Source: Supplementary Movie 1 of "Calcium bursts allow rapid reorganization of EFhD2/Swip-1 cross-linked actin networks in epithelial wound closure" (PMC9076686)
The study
The authors examine what Swip-1, a protein with calcium-binding EF-hand domains, does to the actin cytoskeleton. They use Drosophila macrophages, Drosophila pupal epidermis wounded by laser, mouse melanoma cells and purified proteins.

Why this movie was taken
It is part of the basic description of the protein in living cells. Macrophages carrying a Swip-1-eGFP transgene were filmed during random migration inside an intact wild-type animal about 4 h after puparium formation (prepupa). There is no wound and no drug. One greyscale panel: brightness reports Swip-1-eGFP; there is no separate actin or membrane marker. The supplement says tracheae are also present in the field. Spinning disk microscopy, one image every 20 s for about 30 min; the printed clock (min:sec) runs from 00:00 to 29:40. Scale bar 10 µm. The driver line used for expression is not stated for this movie.

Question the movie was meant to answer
Where in the macrophage is Swip-1-eGFP found, and does its distribution change as the cells move and change shape?

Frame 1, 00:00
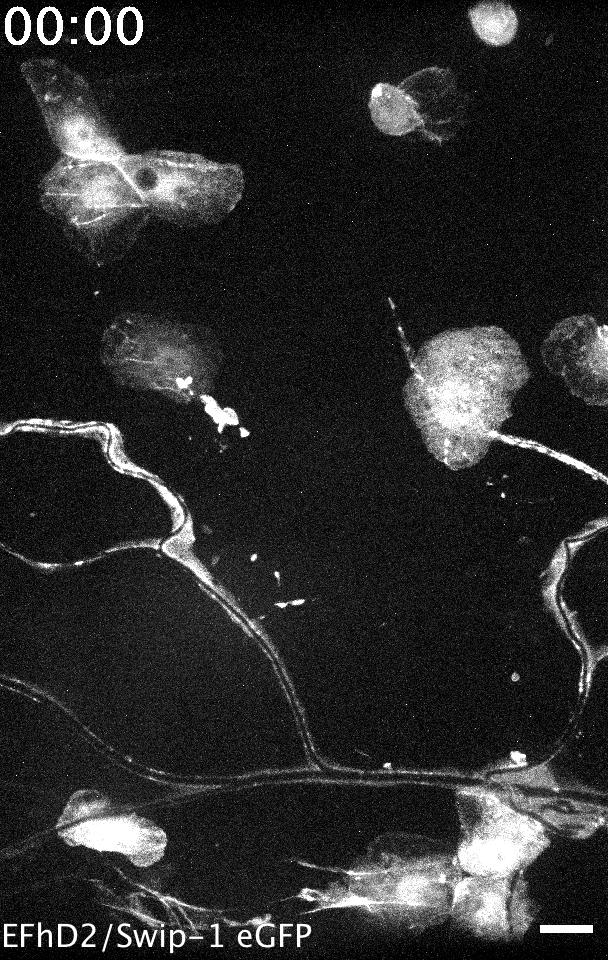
Drosophila macrophages (hemocytes) crawl through the prepupa by polymerising branched actin at their front, which pushes out broad, flat lamellipodia, while contraction and loss of adhesion bring up the rear. Without a wound to attract them, they should wander and repeatedly change which edge leads. Swip-1 has calcium-binding EF-hands, and its mammalian relative EFhD2 binds and bundles actin filaments, so the experiment asks whether it sits with the actin of these changing protrusions.

At the start, the cells are at different stages of spreading. The macrophage in the close-up is spread into a wide lamella with a lobed margin, whereas others are compact, and one near the top has a rounded body with a thin, veil-like protrusion. Swip-1-eGFP fills the cell bodies and extends to the edges of the thin sheets. Its central brightness may largely reflect cell thickness, since there is no volume marker. Bright streaks cross the sheets of the clustered macrophages, possibly actin bundles, folds or overlapping edges. The round void in one of them is probably a phagocytic vacuole.

The branched tubes with dark lumens are tracheae, whose walls also give signal, from transgene expression or autofluorescence. The bright strand meeting the close-up macrophage could be a fine tracheal branch rather than its tail.

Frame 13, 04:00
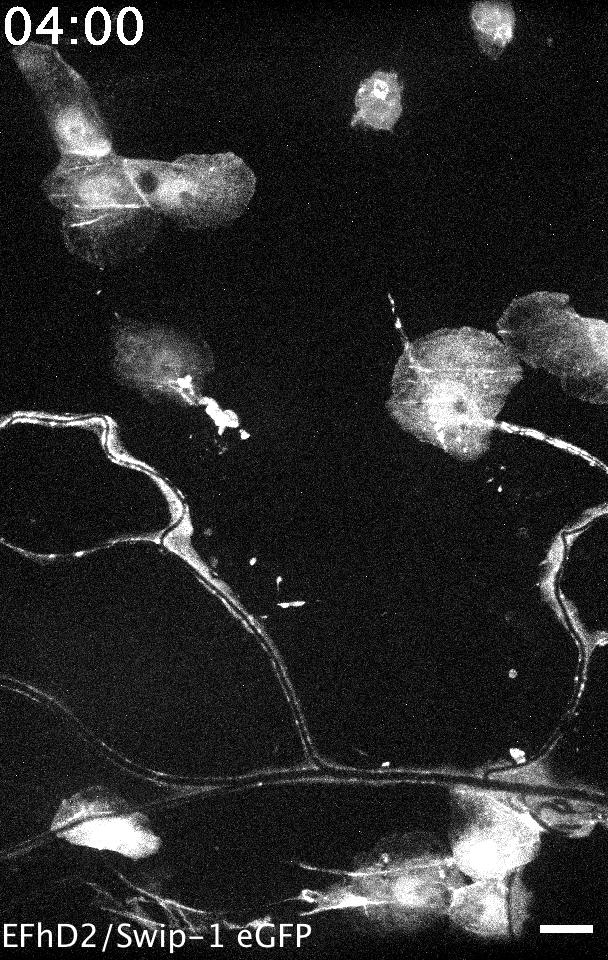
The macrophages are remodelling their protrusions within minutes, mostly without moving far, as expected when no wound biases where actin assembles. The rounded cell near the top withdraws its veil in about two minutes, then puts out small protrusions on a different side, so it is switching its leading edge. The macrophage at the field's edge meets the spread cell's margin as early as 00:40, draws back within a minute, then their lobes come together again by about 04:00. The retreat is brief, and neither cell rounds up or clearly turns away, so it could be weak repulsion or ordinary cycling of the lamella.

Swip-1-eGFP stays throughout these sheets as they reshape. In the rightward cell of the cluster it briefly outlines the advancing margin around 03:00, then fades there, and streaks come and go across the spread macrophage. Both could mark actin-rich ruffles or bundles, but folded, thicker membrane would look similar.

The spread macrophage shifts its margin past the beaded strand while the strand stays put, which favours a tracheal branch over a tail. The dark spot near its centre may be a vacuole or the nucleus.

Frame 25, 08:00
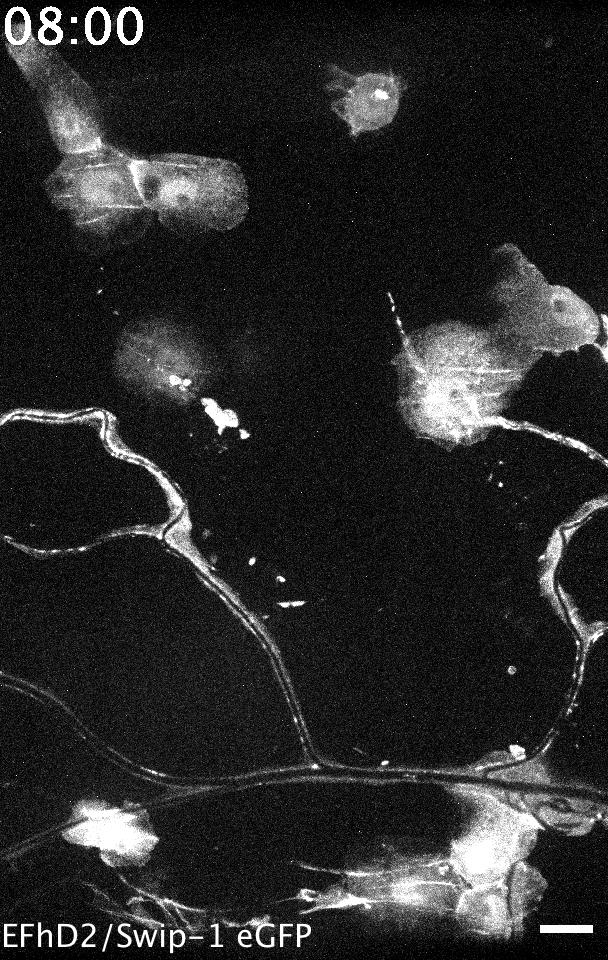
The macrophage at the field's edge has turned its broad spreading into directed crawling. It narrows to a lamella on the side facing the spread macrophage, and its thick cell body follows into view with a smooth, convex rear. That shape suggests front protrusion coupled to rear contraction, probably by myosin II. The bright material just behind the rear is separate, probably part of another cell, and still touches it at 08:00. From about 04:40 the two macrophages' margins stay joined almost continuously, so their sheets probably overlap. Embryonic hemocytes often repel each other on contact, but no retreat is visible here yet.

Near the top, the rounded macrophage extends two narrow veils on opposite sides, which thin into threads by 06:00. The upper one shortens by 07:00 and the lower one persists past 07:20; a ragged veil on one side then replaces both. Competing fronts seem to resolve into one, with no guiding cue apparent.

Swip-1-eGFP enters both threads and sheets. A bright streak near the crawling cell's margin flashes twice, around 04:40 and from 05:40 to 06:20, each time for a minute or less, and the second flash ends as that part of the sheet collapses. This fits a buckling ruffle or fold. Swip-1 therefore accompanies changing protrusions, but local enrichment beyond thickness remains unproven. The dark oval in the crawling cell's body could be a nucleus with less Swip-1, or a vacuole.

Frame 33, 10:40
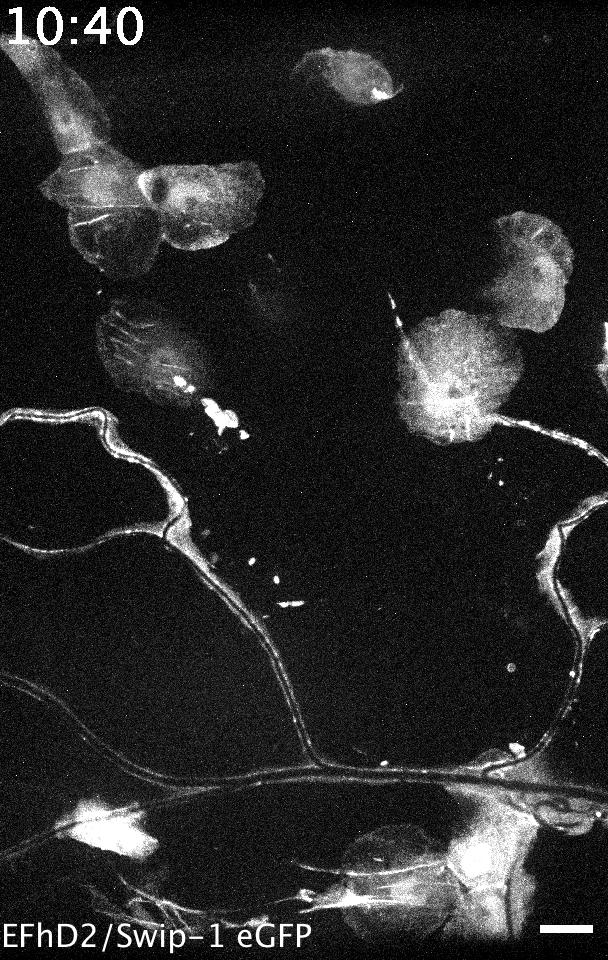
The crawling macrophage is loosening its contact with the spread neighbour while it builds a new front elsewhere. From about 08:40 its contact-side margin draws back and the shared border shrinks, while a lobe grows on its flank. The two margins still touch at 10:20, and a gap is only opening at 10:40, when the lobe is a broad, ruffled lamella facing mostly away. The new front therefore forms before the cells let go. That resembles contact repulsion, in which actin assembly shifts away from the touching edge, but spontaneous repolarisation could look the same. The crawler also detaches from the bright material at the field's edge.

The top macrophage resolves its ragged processes into an elongated shape, with a veil at one end and a bright inclusion at the narrow opposite end.

Swip-1-eGFP fills the new lobe, with transient streaks at its base. It again rims the rightward cluster cell's widening front at 09:00–09:20, then fades there. This recurrence strengthens the case for leading-edge enrichment, though a thick ruffle remains possible.

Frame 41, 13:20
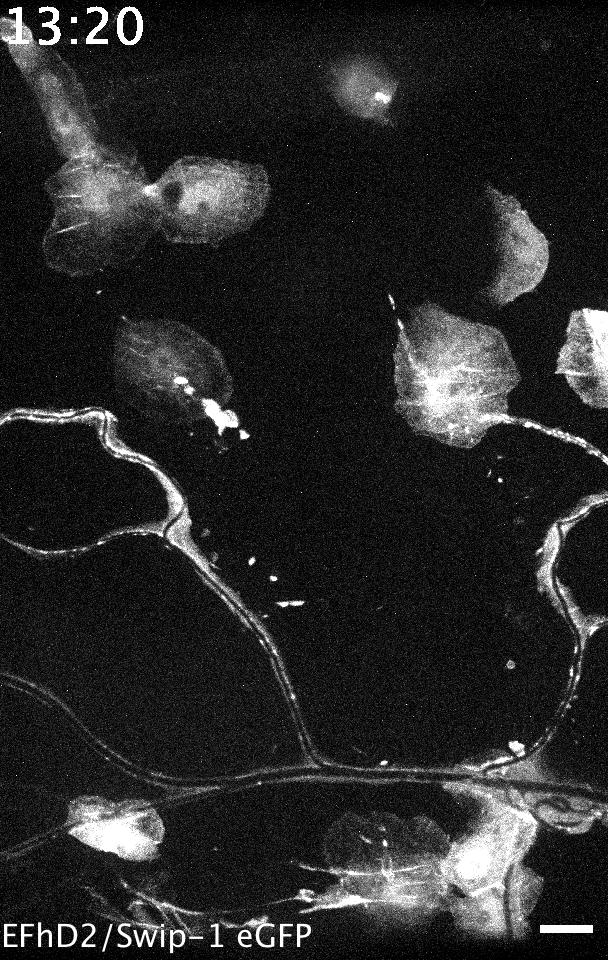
The crawling macrophage abandons the front it had just built, so its turn away from the neighbour was not a lasting repolarisation. Its flank lobe collapses within about a minute: at 11:00 the sheet buckles around a bright rod, and by 11:40 only a small loop remains. Swip-1-eGFP brightness there accompanies retraction, so it could mark condensing actin bundles or simply folded membrane. The gap to the spread cell is now clear, although a small pointed process reaches back to within about 1 µm around 12:00. The crawler's smooth convex side then starts moving inward, about 2 µm between 12:40 and 13:20, while the opposite side fades at a fixed place. This is best read as the rear of a cell crawling out of the focal plane, with its front hidden.

The spread macrophage becomes angular, with Swip-1 streaks running toward its pointed flank, perhaps tension-bearing actin bundles. Another macrophage spreads into view, facing it.

Below the cluster, the dim macrophage loses most of its parallel streaks and spreads a lamella past the bright deposits. The cluster's rightward cell pulls its contact into a narrow neck; Swip-1 brightens at its far margin until 13:00, then fades, repeating the earlier transient enrichment.

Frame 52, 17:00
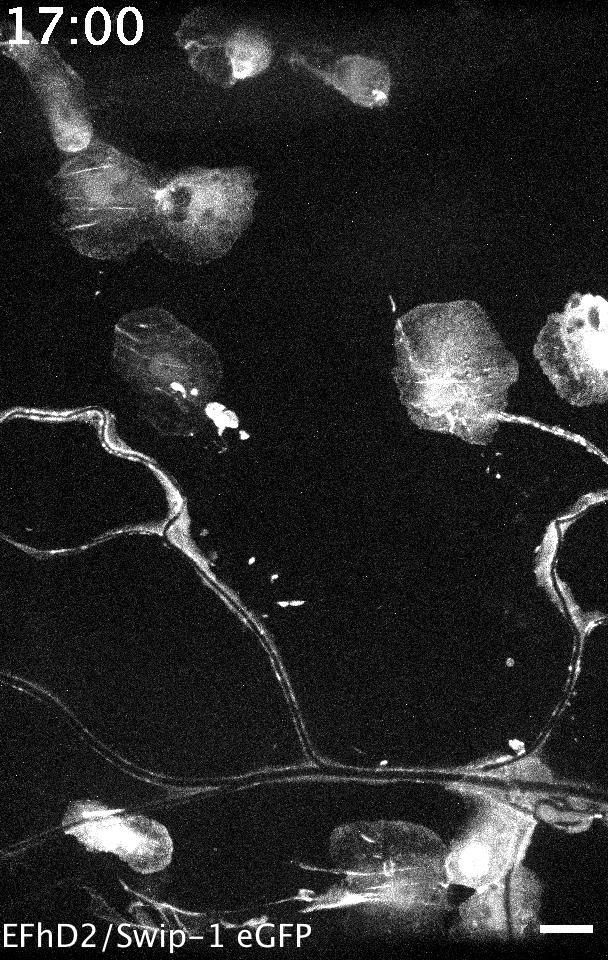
The crawling macrophage is probably migrating out of the focal plane rather than shrinking. Its convex rear advances steadily, about 3 µm/min, while the opposite side keeps fading at the same fixed place, until the last rim of the cell vanishes by 16:40. Its front remains hidden throughout.

The spread macrophage stays put but remodels inside. Swip-1 streaks become parallel and bright at 15:20–15:40, aimed at its pointed flank, then weaken by 17:00. This fits transient tension-bearing actin bundles, though folds could do the same.

The cluster's rightward macrophage shifts its front from its far end to one side. Swip-1 rims that lobe at 15:20 and fades, following the protrusion to its new location. Near the top, the rounded cell extends thin processes toward a newcomer, perhaps by chance. The macrophage entering beside the spread cell contains several dark, Swip-1-poor compartments, probably phagocytic vacuoles.

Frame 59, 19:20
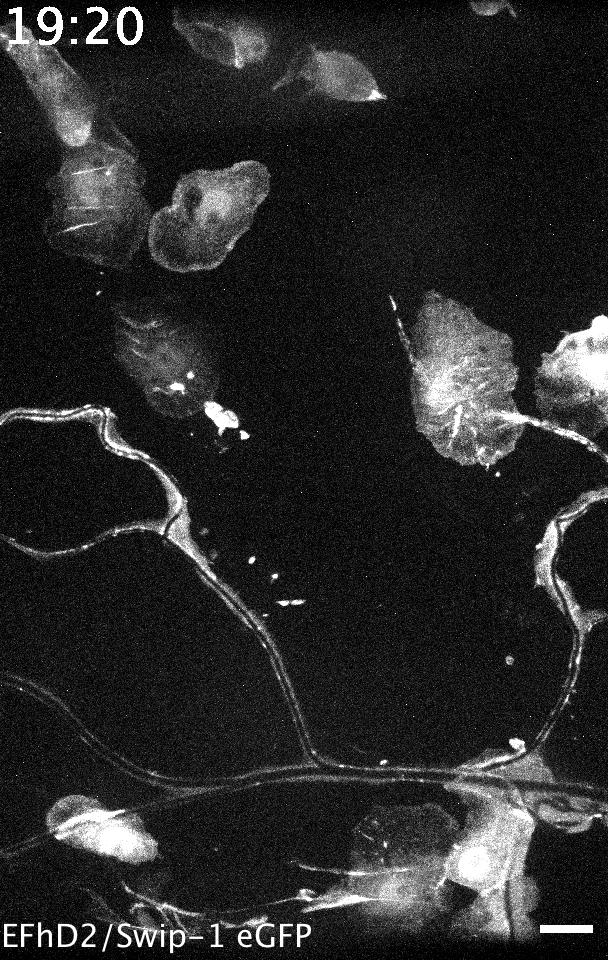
The cluster's rightward macrophage breaks its contact and repolarises. Its neck thins, a gap opens by 18:40, and the former contact is left indented between two lobes. One lobe has curled back almost to the old neighbour by 19:20, so separation is not simple repulsion. Swip-1 lines much of this cell's margin from 18:00 onward. That lasts longer than the earlier flashes and supports enrichment in edge actin, although a thickened edge would look alike.

The spread macrophage first pushes its upper end about 2.5 µm along the upper beaded strand, until about 18:00, then narrows and starts to pull back there. Its opposite lobe advances about 4 µm, reaching the small bright deposits; whether it takes them up is not visible. Its Swip-1 streaks change from parallel to a fan running from the cell centre into this lobe and the flank. Actin bundles reorganised along new lines of tension could do this, as could folds. The vacuolated neighbour approaches that flank, but a gap remains.

Near the top, the compact macrophage withdraws a brief loop beside its bright inclusion, then becomes spindle-shaped.

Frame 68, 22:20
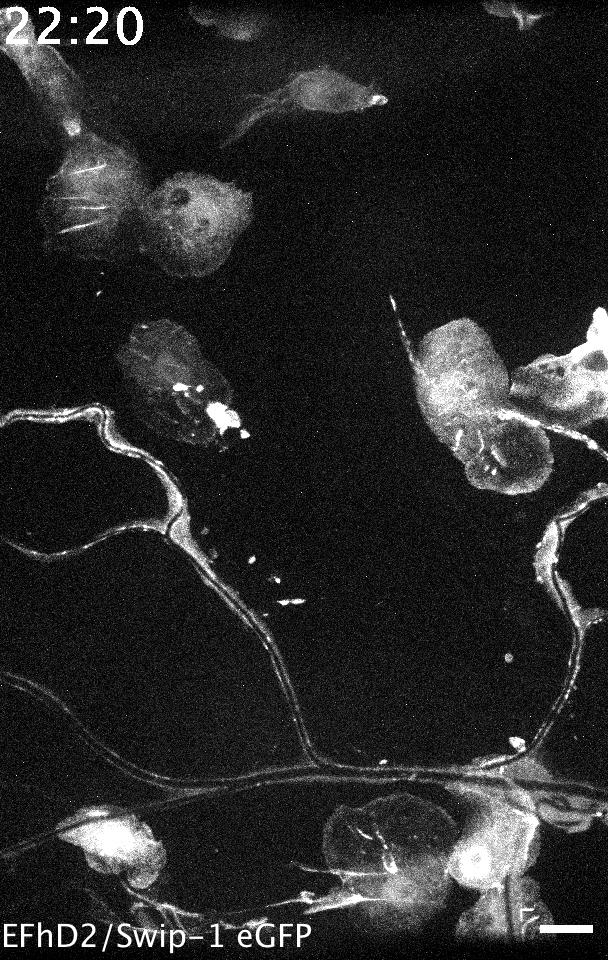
The spread macrophage moves by shifting lamella from one end to the other: its upper end withdraws about 5 µm while a thin, round lobe grows out beneath the tracheal branch from 20:00. The vacuolated neighbour touches its flank only at about 21:20, so that contact did not trigger the new front, and a narrow gap has reopened by 22:20. A small deposit hardly moves as the lobe advances over it, which shows coverage but not uptake. The fan of Swip-1 streaks gives way to short rods at the lobe base, and Swip-1 rims the lobe by 22:20, probably as bundles disassemble and edge actin builds, though folds remain possible.

The cluster's rightward macrophage loses its Swip-1 rim by about 19:40 as its edge stops advancing, then rounds up and touches its old neighbour again by 21:20. Edge enrichment is therefore reversible, and the cells' separation was temporary.

Near the top, the spindle-shaped macrophage extends long, branched processes. Its inclusion-bearing end stays put, which argues against retraction fibres left by a moving cell.

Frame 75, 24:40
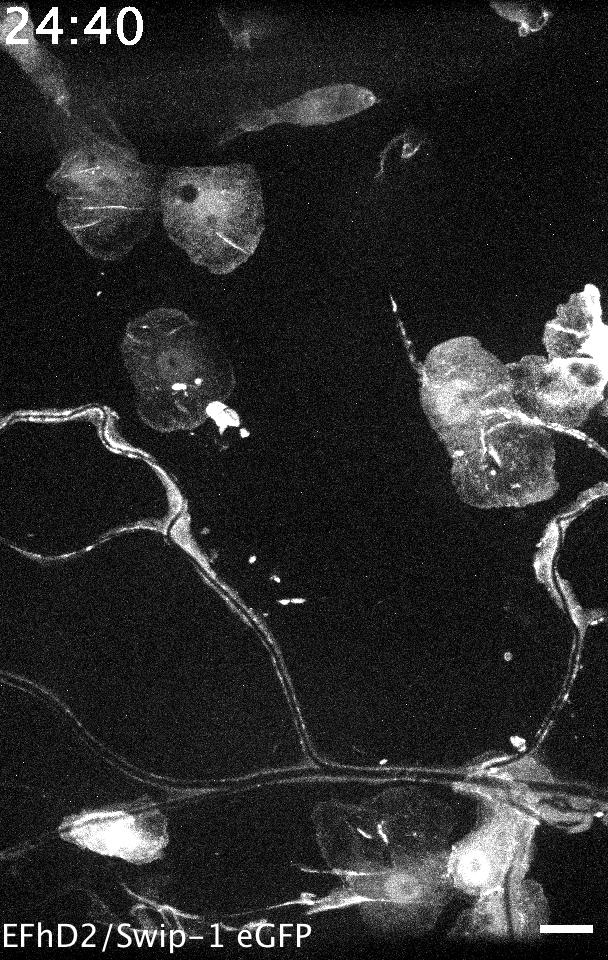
The spread macrophage completes its shift into the new lobe. Its upper end withdraws another 3–4 µm, while the lobe advances about 2–3 µm, mostly before 23:20, then broadens until the waist behind it fills in. Swip-1 rims the lobe while it advances and fades as it stalls, fitting reversible recruitment to growing edge actin. The vacuolated neighbour re-forms contact by 23:20 and spreads a lamella against or over its flank, again without visible repulsion.

The cluster's rightward macrophage spreads from a rounded into a squarer shape. Swip-1 lines its free margin brightly at 23:00–23:20, then fades by 24:40 as a gap opens beside its neighbour and an internal streak appears. This repeats the edge enrichment, and its brightness again falls as the margin slows, though a thickened rim remains possible.

Below them, the dim macrophage draws its thin lower sheet off the largest deposit by 23:20, then spreads back until it touches the near side again at 24:40. The deposit stays put, so it had been covered rather than engulfed. The top macrophage merges its branched processes into one tapering extension, and its opposite tip follows slightly, perhaps starting to crawl.

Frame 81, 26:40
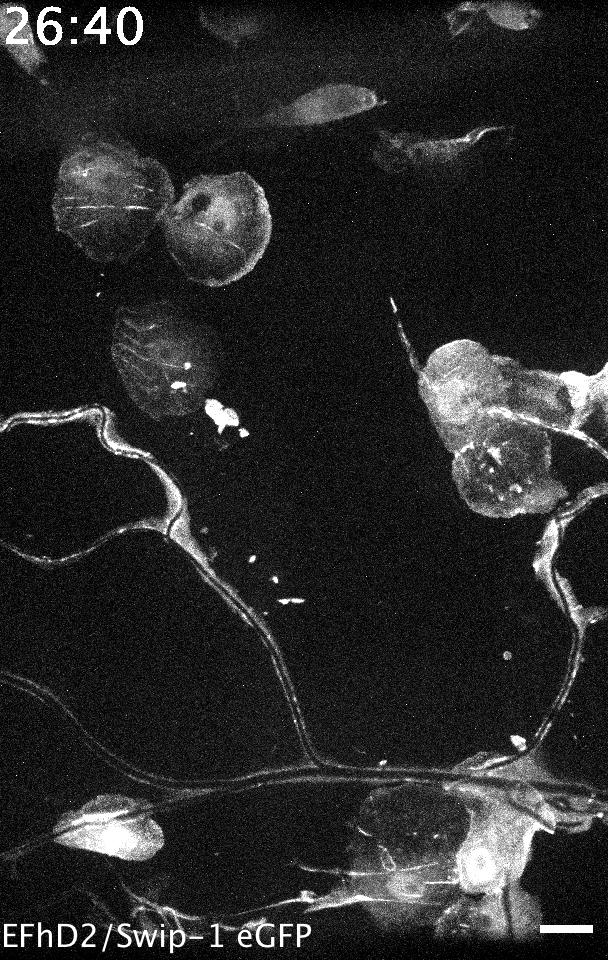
The cluster's rightward macrophage re-forms contact with its neighbour while building a front on the far side. Its internal streak fades, a clear gap opens by 25:40, and the margins rejoin by 26:20. Swip-1 then rims the margin opposite the contact by 26:40, again fitting enrichment in growing edge actin. The neighbour's streaks return, pointing toward the junction; touching embryonic hemocytes can align actin bundles this way (PMC4398973), but similar streaks were present before contact.

The spread macrophage's lobe advances about 2 µm more and sends one corner to within about a micrometre of a second tracheal branch; scattered Swip-1 dots join the rods inside it from 26:00. The vacuolated macrophage loses its outer lobe by about 25:40, bulges beside the spread cell, then flattens into a taut band by 26:20, probably under tension between its attachments.

The dim macrophage withdraws from the deposits and gains parallel Swip-1 streaks from 26:00, perhaps contractile bundles or folds. One small deposit shifts 3–4 µm while the others hardly move, so it may be engulfed or carried on the surface.

Near the top, a Swip-1 loop opens into a crumpled sheet about 25 µm long, probably a stretched macrophage coming into focus.

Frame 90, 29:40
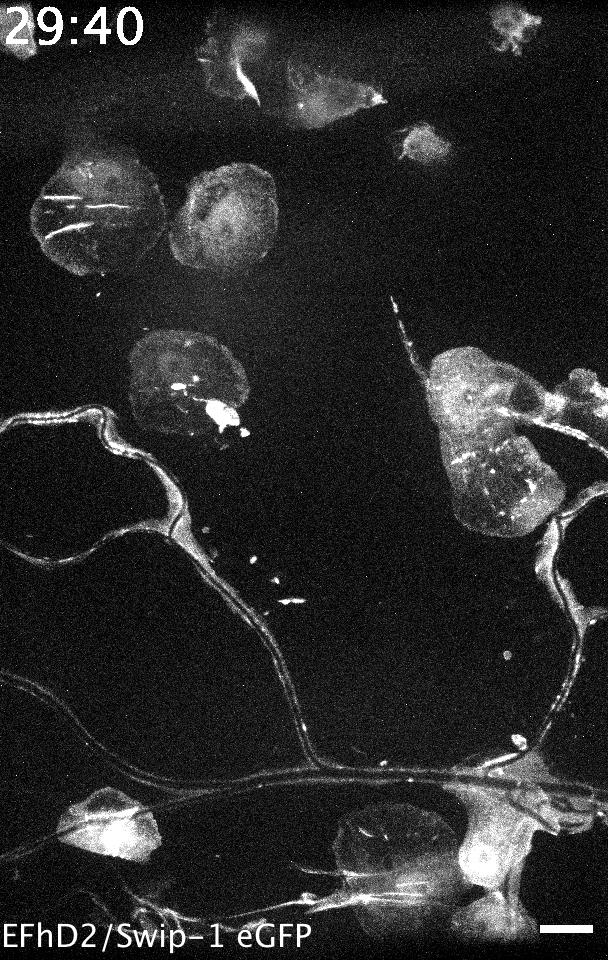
The macrophages are still cycling between protrusion and retraction, with no shared direction. The spread macrophage extends its lower lobe about 4 µm, and the lobe's corner reaches a second tracheal branch at about 27:00 and stays against it. The cell now spans two branches, with Swip-1 in scattered dots and rods inside the lobe.

The dim macrophage reverses: its parallel Swip-1 streaks vanish by about 27:40, then it spreads about 6 µm back over the largest deposit as its opposite edge follows. A small deposit moves with the cell while the large one stays put, so only the small one is held or engulfed.

The cluster's rightward macrophage loses its Swip-1 rim as that edge stalls, then breaks contact around 28:00–28:40 and spreads back toward its neighbour. The neighbour's streaks thicken on its far side despite the separation, so they need no cell contact; probably they are actin bundles, though folds remain possible.

Near the top, the tapering extension curls back into a broad veil, and the crumpled, stretched macrophage beside it contracts into a compact, spiky cell.

Across the movie, Swip-1 follows every protrusion and transiently marks edges and streaks; proving enrichment needs an actin or volume marker.

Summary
Macrophages in the unwounded prepupa wander by repeatedly building and withdrawing lamellipodia, probably through branched actin assembly at growing edges and myosin-driven contraction elsewhere. No shared direction emerges. One macrophage crawls in beside the large spread cell, touching it on and off from 00:40 and almost continuously from 04:40. It starts a new flank lobe around 09:00, separates by about 11:00, loses the lobe by 11:40, then leaves view by 16:40, probably out of the focal plane. The spread macrophage stays on its tracheal branch but shifts its lamella from one end to the other between about 19:00 and 24:40, and its lobe reaches a second branch at about 27:00. A vacuolated neighbour first touches it at about 21:20. The cluster's rightward macrophage breaks contact at 18:40 and later rejoins and separates again. Near the top, a rounded cell with a veil becomes spindle-shaped, then forms a broad veil by 29:40. Swip-1-eGFP enters all these protrusions, with transient bright rims on some advancing margins and changing internal streaks. The tracheae hardly change, so the remodelling belongs to the macrophages.

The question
The movie answers partly. Swip-1-eGFP is found throughout the macrophage, in the cell body, thin lamellae and fine processes (00:00, 10:40, 24:40), and is weaker in dark vacuole-like compartments (17:00). Its distribution changes with movement. In the cluster's rightward cell, the far margin is usually dimmer than the sheet behind it (about 0.7 times), but rises to about twice as bright in bursts around 03:00, 09:20, 23:20 and 26:40. These bursts come as the edge advances at roughly 2–4 µm/min, or about 20 s later, and fade as it stalls. Streaks also appear, realign and vanish, including parallel ones at 15:20–15:40 and dots and rods from 26:00. This favours reversible recruitment to growing edge actin, and a review describes Swip-1 as enriched in forming lamellipodia of immune cells (PMC10070769). Thick ruffles or folds could also brighten, so without an actin or volume marker, true enrichment and actin binding remain unproven here.

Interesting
First, the rims and streaks may be short-lived because calcium releases Swip-1 from actin. In the study's movie of macrophages with calcium-binding-deficient Swip-1, cell outlines and long internal streaks persist for many minutes, and the edge is typically slightly brighter than the interior (ratio about 1.1, against about 0.8 here). I am moderately confident; different animals and imaging, or altered cell shape, could contribute. Imaging a calcium sensor with Swip-1, Lifeact and a membrane marker would show whether calcium rises as each rim or streak fades.

Second, touching macrophages often stay together or rejoin, unlike the repulsion described in embryonic hemocytes. Contact inhibition may be weaker at this stage, but embryonic hemocytes also fail to repel when one meets a static cell (PMC4398973), and the spread cell hardly travels. Few contacts were seen and some cells may overlap at different depths. Tracking many collisions in three dimensions, against chance turning, would decide.

Third, some macrophages remain on tracheal branches for the whole movie, including the spread cell and a compact bright cell, while others roam; the spread cell also reaches a second branch. The supplement notes that some cells migrate along tracheae, so tracheae may serve as tracks or anchors. Confidence is low, because optical overlap could mimic attachment. Separate tracheal and macrophage labels, longer tracking and laser cutting of a branch could test whether the cells are guided or held there.

